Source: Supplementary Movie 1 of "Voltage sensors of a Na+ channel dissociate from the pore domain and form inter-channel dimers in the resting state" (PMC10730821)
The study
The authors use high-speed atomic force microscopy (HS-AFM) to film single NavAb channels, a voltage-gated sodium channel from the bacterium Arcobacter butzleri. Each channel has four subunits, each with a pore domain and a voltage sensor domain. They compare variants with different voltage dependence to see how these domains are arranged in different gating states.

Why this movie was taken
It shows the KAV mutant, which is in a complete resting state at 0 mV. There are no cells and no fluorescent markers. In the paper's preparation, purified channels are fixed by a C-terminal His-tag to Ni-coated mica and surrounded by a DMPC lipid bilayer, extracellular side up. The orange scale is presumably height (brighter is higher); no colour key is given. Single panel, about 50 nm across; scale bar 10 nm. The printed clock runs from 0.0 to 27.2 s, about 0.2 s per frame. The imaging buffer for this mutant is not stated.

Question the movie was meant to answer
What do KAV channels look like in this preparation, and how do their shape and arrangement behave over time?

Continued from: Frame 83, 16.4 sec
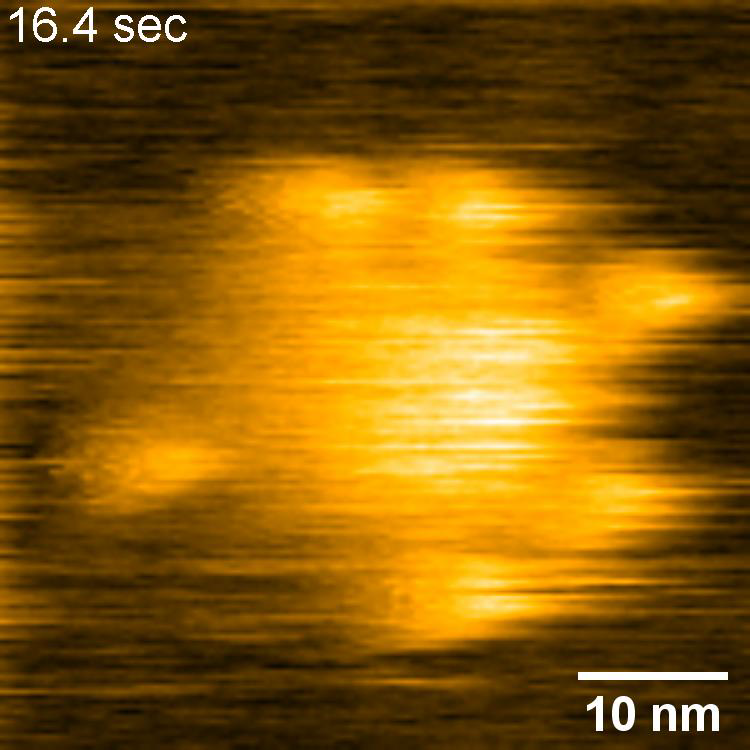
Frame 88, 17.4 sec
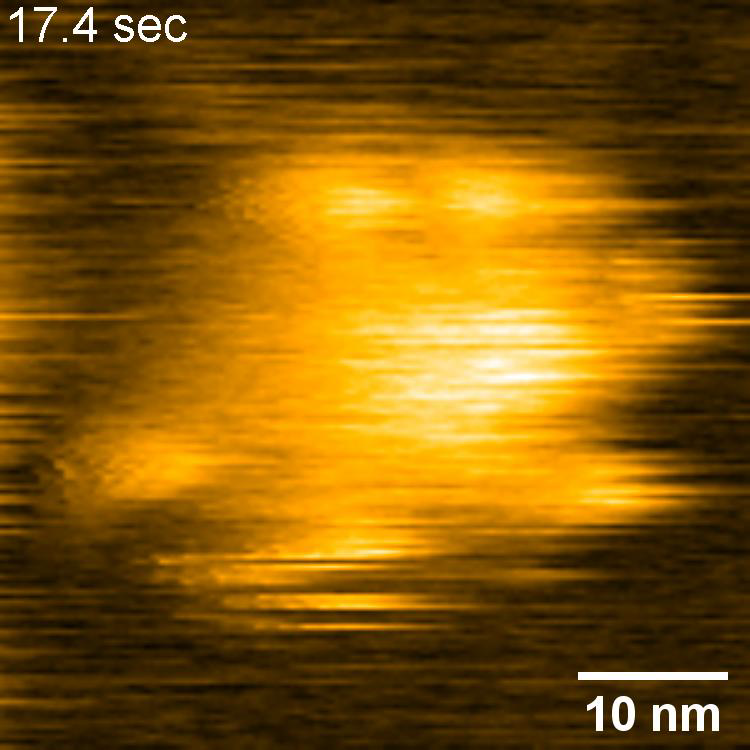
The near-end particle keeps swinging beside a largely stable core, so its reunion with the lower crowded-flank particle was again brief. It moves about 6 nm toward that neighbour at 16.6 s and about 12 nm back toward the single-flank lobe by 16.8 s, then returns partway by 17.2 s. At 17.4 s it breaks into separate bands some 10 nm nearer the single-flank lobe, probably because it moved while being scanned. These reversals and intermediate positions favour one moving particle over a swap, and 0.2 s sampling probably misses faster motion.

The upper crowded-flank particle, a clear mound through 17.2 s, is now only broken streaks merging with raised material beside the core. It may have become mobile too, or tilted inward, but brief tip disturbance could look similar. The lower crowded-flank particle moves only 1-2 nm, and the far-end pair and single-flank lobe hold. Loosely held channels at one part of the cluster's edge fit this; tip pushing remains possible.

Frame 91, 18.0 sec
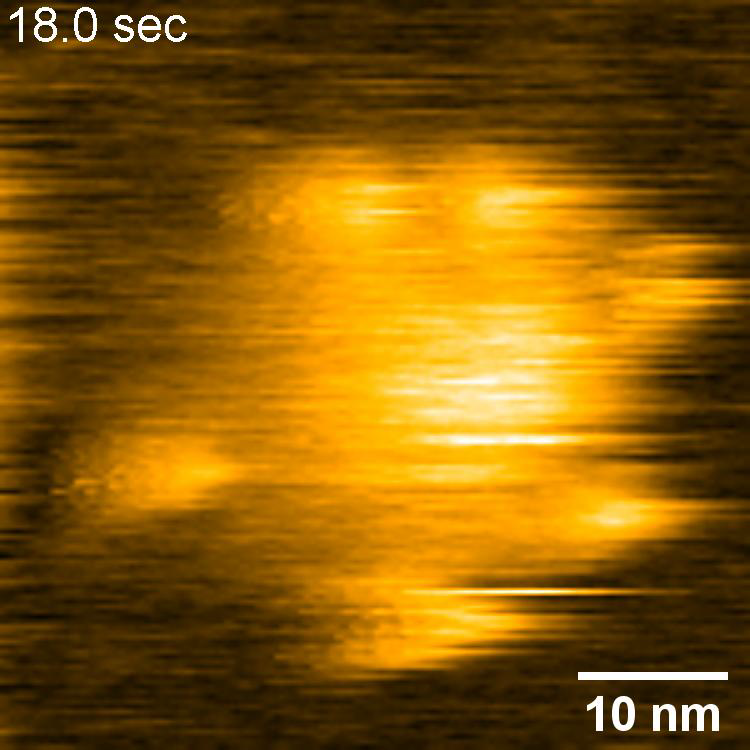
The two mobile particles come together again and then shift separately, so their link remains loose. By 17.6 s the near-end particle, broken into bands at 17.4 s, is one clear mound 5-6 nm closer to the lower crowded-flank particle, about 13 nm from it. At 17.8 s the near-end particle holds still while its neighbour swings about 4 nm toward the upper crowded-flank particle; that neighbour is back by 18.0 s, as the near-end particle slides about 3 nm outward. Raised material between them thins and refills with these moves, as if the edge follows its particles.

The upper crowded-flank particle is a distinct mound again at 17.6 s, so its loss at 17.4 s was not a lasting inward tilt. By 18.0 s it has split into two bands, probably from jitter during scanning. The far-end pair and single-flank lobe hold. Independent movement fits neighbouring channels that are each loosely held to the cluster; a thin, tall streak beside the near-end particle could be a very brief excursion or a tip push.

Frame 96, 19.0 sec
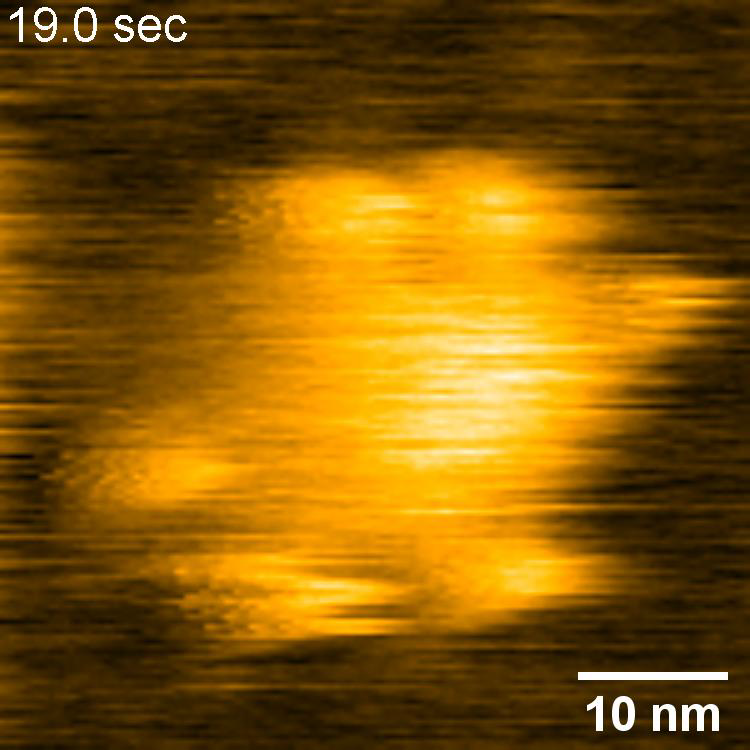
Two edge particles step round the cluster in the same direction, emptying the lower site on the crowded flank and putting two particles at the near end. Both are restless first. At 18.2 s the flank particle is only a thin streak, and by 18.4 s it sits about 3-4 nm toward its upper neighbour. The near-end particle is cut short, with a stray band outward toward the single-flank lobe, so it was probably already moving during scanning.

By 18.6 s the flank particle appears to have swung about 10 nm to the near end. Its partner, at first broken into bands, lies some 13 nm toward the single-flank lobe. They then waver by 3-5 nm, ending about 15 nm apart.

As at 6.2 s, one particle may fill space another vacates, but here one scan hides the order and cannot exclude a swap. The other four lobes and the core persist, though the upper crowded-flank one is streaky, which suits local shuffling of channels along one edge of the cluster; tip pushing remains possible.

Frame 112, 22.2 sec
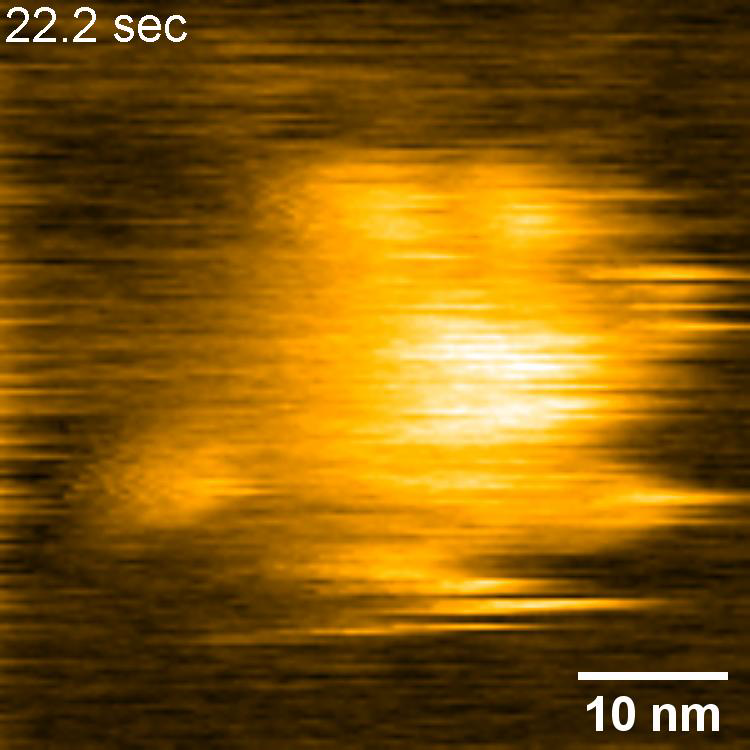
The two near-end particles hold their new arrangement for about 3 s, then step back round the cluster, reversing the move seen at 18.6 s. The particle nearer the single-flank lobe is broken into bands in most scans up to 20.6 s, so it probably jitters faster than the scan, while its partner is mostly compact. Their spacing is 14-17 nm at first and about 12-13 nm at 21.2-21.6 s.

By 22.2 s the partner has swung roughly 10 nm back to the crowded flank. The other particle's old site has lowered, and uneven bands now reach toward the place the partner left. That suggests it is following into the vacated space while being scanned, although the outer bands could instead be a second record of the partner.

The upper crowded-flank particle is streaky, but at 20.4 s it is a clear mound for a single scan, so it is still there and probably moving faster than the scan. The far-end pair, single-flank lobe and core persist. Reversible stepping again fits loosely held channels crowded along one edge, but a swap or tip pushing remains possible.

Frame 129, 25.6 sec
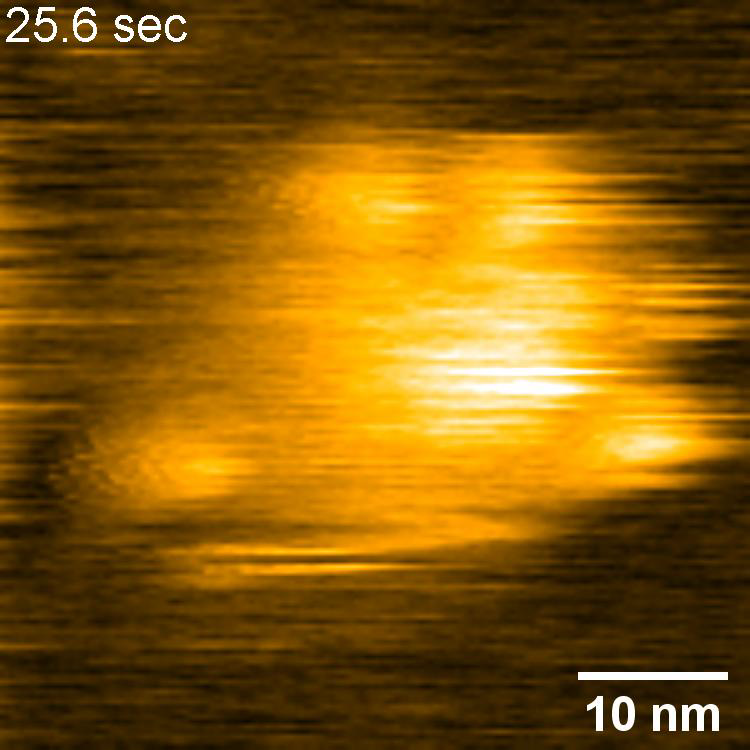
The near-end particle did follow its partner into the vacated space: by 22.4 s it is one mound at the middle of the near end, about 13 nm from the partner on the crowded flank. That makes a second record of the partner at 22.2 s unlikely.

It then swings back and forth and its partner tends to shift with it. At 23.2 s it moves about 9 nm toward the crowded flank while the partner slides farther up that flank; both reverse over the next scans. From 23.6 s it alternates between a low, streaky position beside the single-flank lobe (23.6, 24.4, 25.0 and 25.4 s) and a mound at the near end (24.2, 24.6 and 25.2 s), in steps of about 10-13 nm within 0.2 to 0.6 s. The partner visits the near end at 25.0 s, is back on the flank by 25.2 s, and at 25.6 s stands high there, over 20 nm from its neighbour; the edge between them recedes, as at 16.2 s.

The shared direction of many steps suggests crowding or contact between two neighbouring channels, not a rigid link. The upper crowded-flank particle, distinct at 24.4-25.0 s, is streaky again, while the far-end pair, single-flank lobe and core persist. Tip pushing remains possible.

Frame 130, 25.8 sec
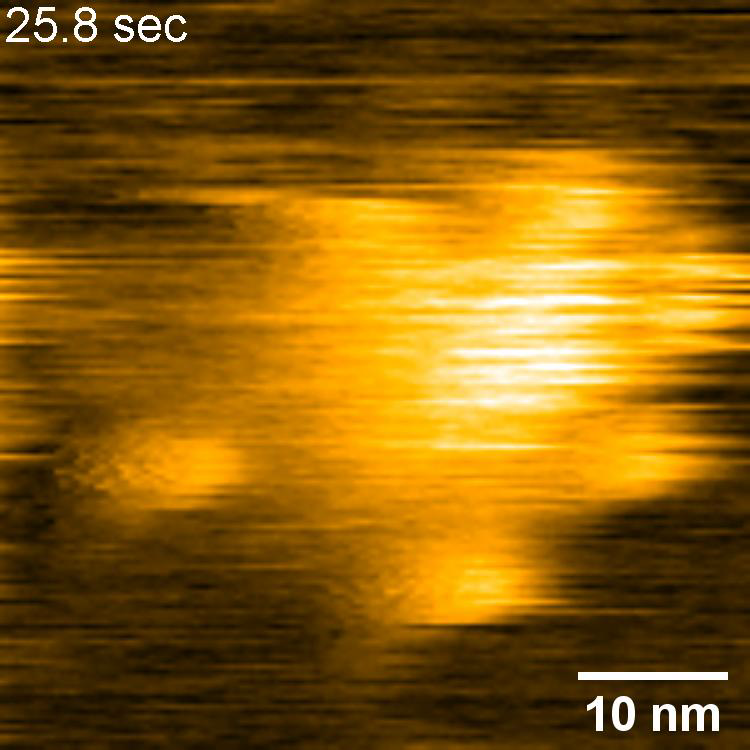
The near-end particle swings away from the single-flank lobe and becomes a compact mound at the middle of the near end, so the wide separation at 25.6 s was brief. Its thin bands beside that lobe are gone, and the new mound lies about 15 nm away, roughly 14 nm from the lower crowded-flank particle. That partner moves only 1-2 nm and drops in height, so the near-end particle moved largely alone, as at 16.4 s. Raised material again connects it to the core and has receded near its old site. Its abrupt outer edge hints at further motion during the scan.

The far-end pair is less steady than it has been since 4.0 s: the member on the single-flank side is cut off, with a streak extending outward, while its partner sits about 4 nm nearer the crowded flank. Movement during scanning is likely, but brief tip disturbance could do this. The single-flank lobe and core persist. A 15 nm swing of a compact mound again suits a whole channel sliding along the cluster's edge better than a VSD on its linker, though tip pushing remains possible.

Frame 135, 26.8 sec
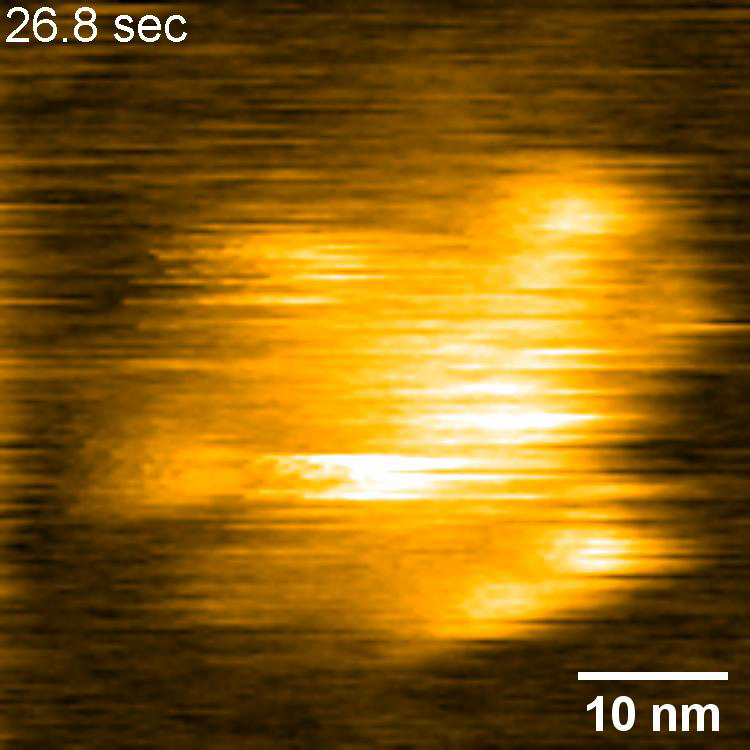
The looseness reaches the far-end pair again, as it did between 2.2 and 4.0 s, so mobility isn't confined to the near side. Its member toward the single-flank lobe first lies on that side at 26.0 s, swings about 13 nm toward its partner by 26.2 s, then goes most of the way back by 26.4 s and stays streaky. Its partner remains a distinct mound and from 26.4 s stands almost as high as the core, perhaps tilted or pushed up on its neighbours.

The lower crowded-flank particle drops to a thin streak at 26.0 and 26.6 s but is compact in between, so it probably makes brief excursions rather than detaching. By 26.8 s it lies only 7-8 nm from the near-end particle, about half their earlier spacing. The upper crowded-flank particle no longer forms a mound, only faint streaks.

A very high band also appears between the single-flank lobe and the core. It starts and stops within a few scan lines, while that lobe persists, so it may be core material briefly lifted, a passing loose protein or a tip effect. Loosely held channels fit the rest, without a gating step.

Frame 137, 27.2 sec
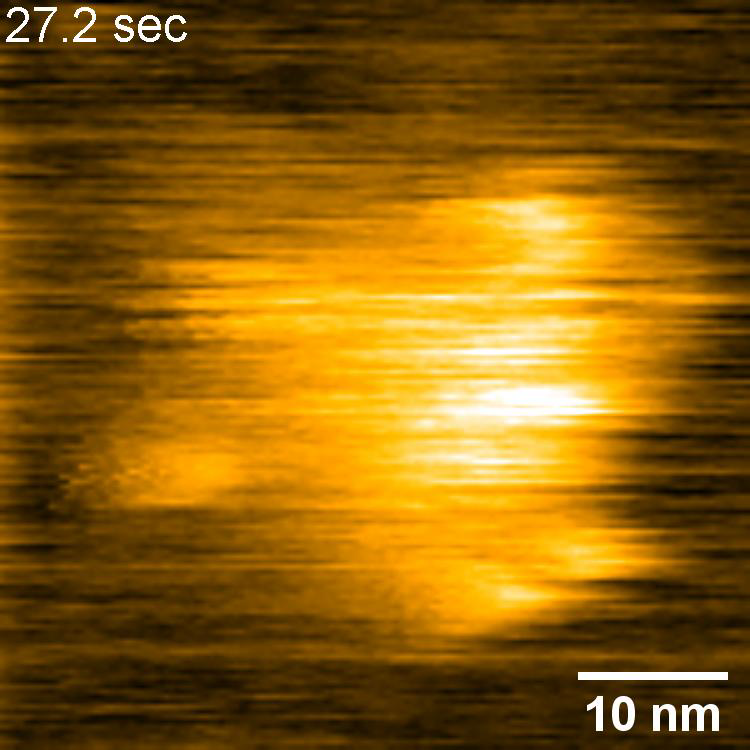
The edge particles stay loose to the end, while the core survives the tall event at 26.8 s. That high band is gone by 27.0 s and the single-flank lobe beside it is unchanged, so it was a passing excursion or tip effect rather than a lasting rearrangement.

The far-end member toward the single-flank lobe moves most: a short streaky ridge at 27.0 s becomes low, broken bands spread several nanometres toward that lobe by 27.2 s, probably from jitter during scanning. Its partner shifts only about 2 nm. The near-end and lower crowded-flank particles stay about 6 nm apart, joined by raised material, though the latter ends lower. They may touch briefly, but earlier separations rule out a permanent link. The upper crowded-flank particle is only a faint streak.

Over 27 s the particles repeatedly left and regained positions without a voltage step, and the cluster neither broke up nor changed area much. Their size and spacing, about one NavAb channel each, make them probably whole resting channels, or their pore domains, shuffling along the edge of a cluster. The VSDs themselves aren't resolved, so how they sit around each pore, and whether they hold the channels together, remains open; tip pushing isn't excluded.

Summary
NavAb's pore conducts sodium, and its four voltage sensor domains (VSDs) drive gating through the S4-S5 linkers. KAV rests at 0 mV, so its resting arrangement can be filmed without a voltage step. At 0.0 s the protein spans about 43 by 34 nm, some 900 nm², with roughly six lobes around a high core. A lone KAV particle in the study's companion movie covers only about 50 nm², so this is a cluster of many channels.

The core and the cluster's area persist throughout, though the core's highest part shifts and flickers. The near-end and lower crowded-flank particles repeatedly move 5-16 nm: they step round the edge by 6.2 s, converge at 14.4 s, separate by 16.2 s, rejoin at 16.4 s, and step round again by 19.0 s. A near-end particle apparently lost at 11.8 s was back at 12.0 s. From 23.6 to 25.6 s it alternated between two places every few scans. The single-flank lobe stays steadiest. The far-end pair moved at 2.2-4.0 s and loosens again from 25.8 s. The upper crowded-flank particle turns streaky from 17.4 s and is only a faint trace by the end. The lobes are probably whole channels, or their pore domains, at the cluster's edge; tip pushing is not excluded.

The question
Partly answered. In this preparation KAV channels gather in a broad, irregular cluster with a persistent raised interior and separate, mobile particles along its edge; no compact fourfold particle is seen. The frames at 0.0, 6.2, 14.4 and 19.0 s show this shape, and 16.2-16.4, 18.4-18.6 and 22.2-25.8 s show edge particles leaving and regaining positions within 0.2 s to a few seconds. Isolated lobes measure about 11-13 nm along the scan lines and 5-8 nm across them, near the 9-10 by 7-8 nm of the lone KAV particle, and neighbours usually sit 10 nm or more apart. A VSD is about 3 nm wide. A broad tip widens small bodies, so the match in size is strong but not proof.

The movie doesn't resolve pores or VSDs or count channels, so it can't show whether the VSDs leave their pores at rest. Companion movies of wild-type and N49K channels show single fourfold rings with arms that last for tens of seconds. They were filmed closer up on single channels, so they don't by themselves show that clustering belongs to the resting state.

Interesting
1. Resting channels may be held together through their VSDs. The edge particles move many nanometres yet return, so something reversible keeps them at the cluster. The study also simulates a pair of VSDs, which points the same way, but no contact is seen here. Mammalian sodium channels can also pair, through a different interaction (PMC5727259). Test with cysteine cross-links between VSDs, VSD-deleted channels, dilution, and the same scan size for resting and activated variants.

2. Identical channels behave unequally. The single-flank lobe typically shifts 0.5 nm per scan, while the near-end particle shifts about 3.5 nm and exceeds 5 nm in about a third of steps. Contacts with neighbours, or the His-tag's grip on the mica, might hold some channels. The difference is clear, its cause unknown. Test by tracking many clusters, changing the anchoring, and varying tip force and scan direction.

3. The two mobile neighbours tend to step round the edge in the same direction. From 2.2 s their angular positions correlate at about 0.6 and their steps at about 0.5, above every time-shifted control, with no clear leader. Crowding or loose contact could do this, and each also moves alone (16.4, 25.8 s). Confidence is moderate, because swaps and mid-scan moves blur identity. Test with faster imaging or line scans and many clusters.

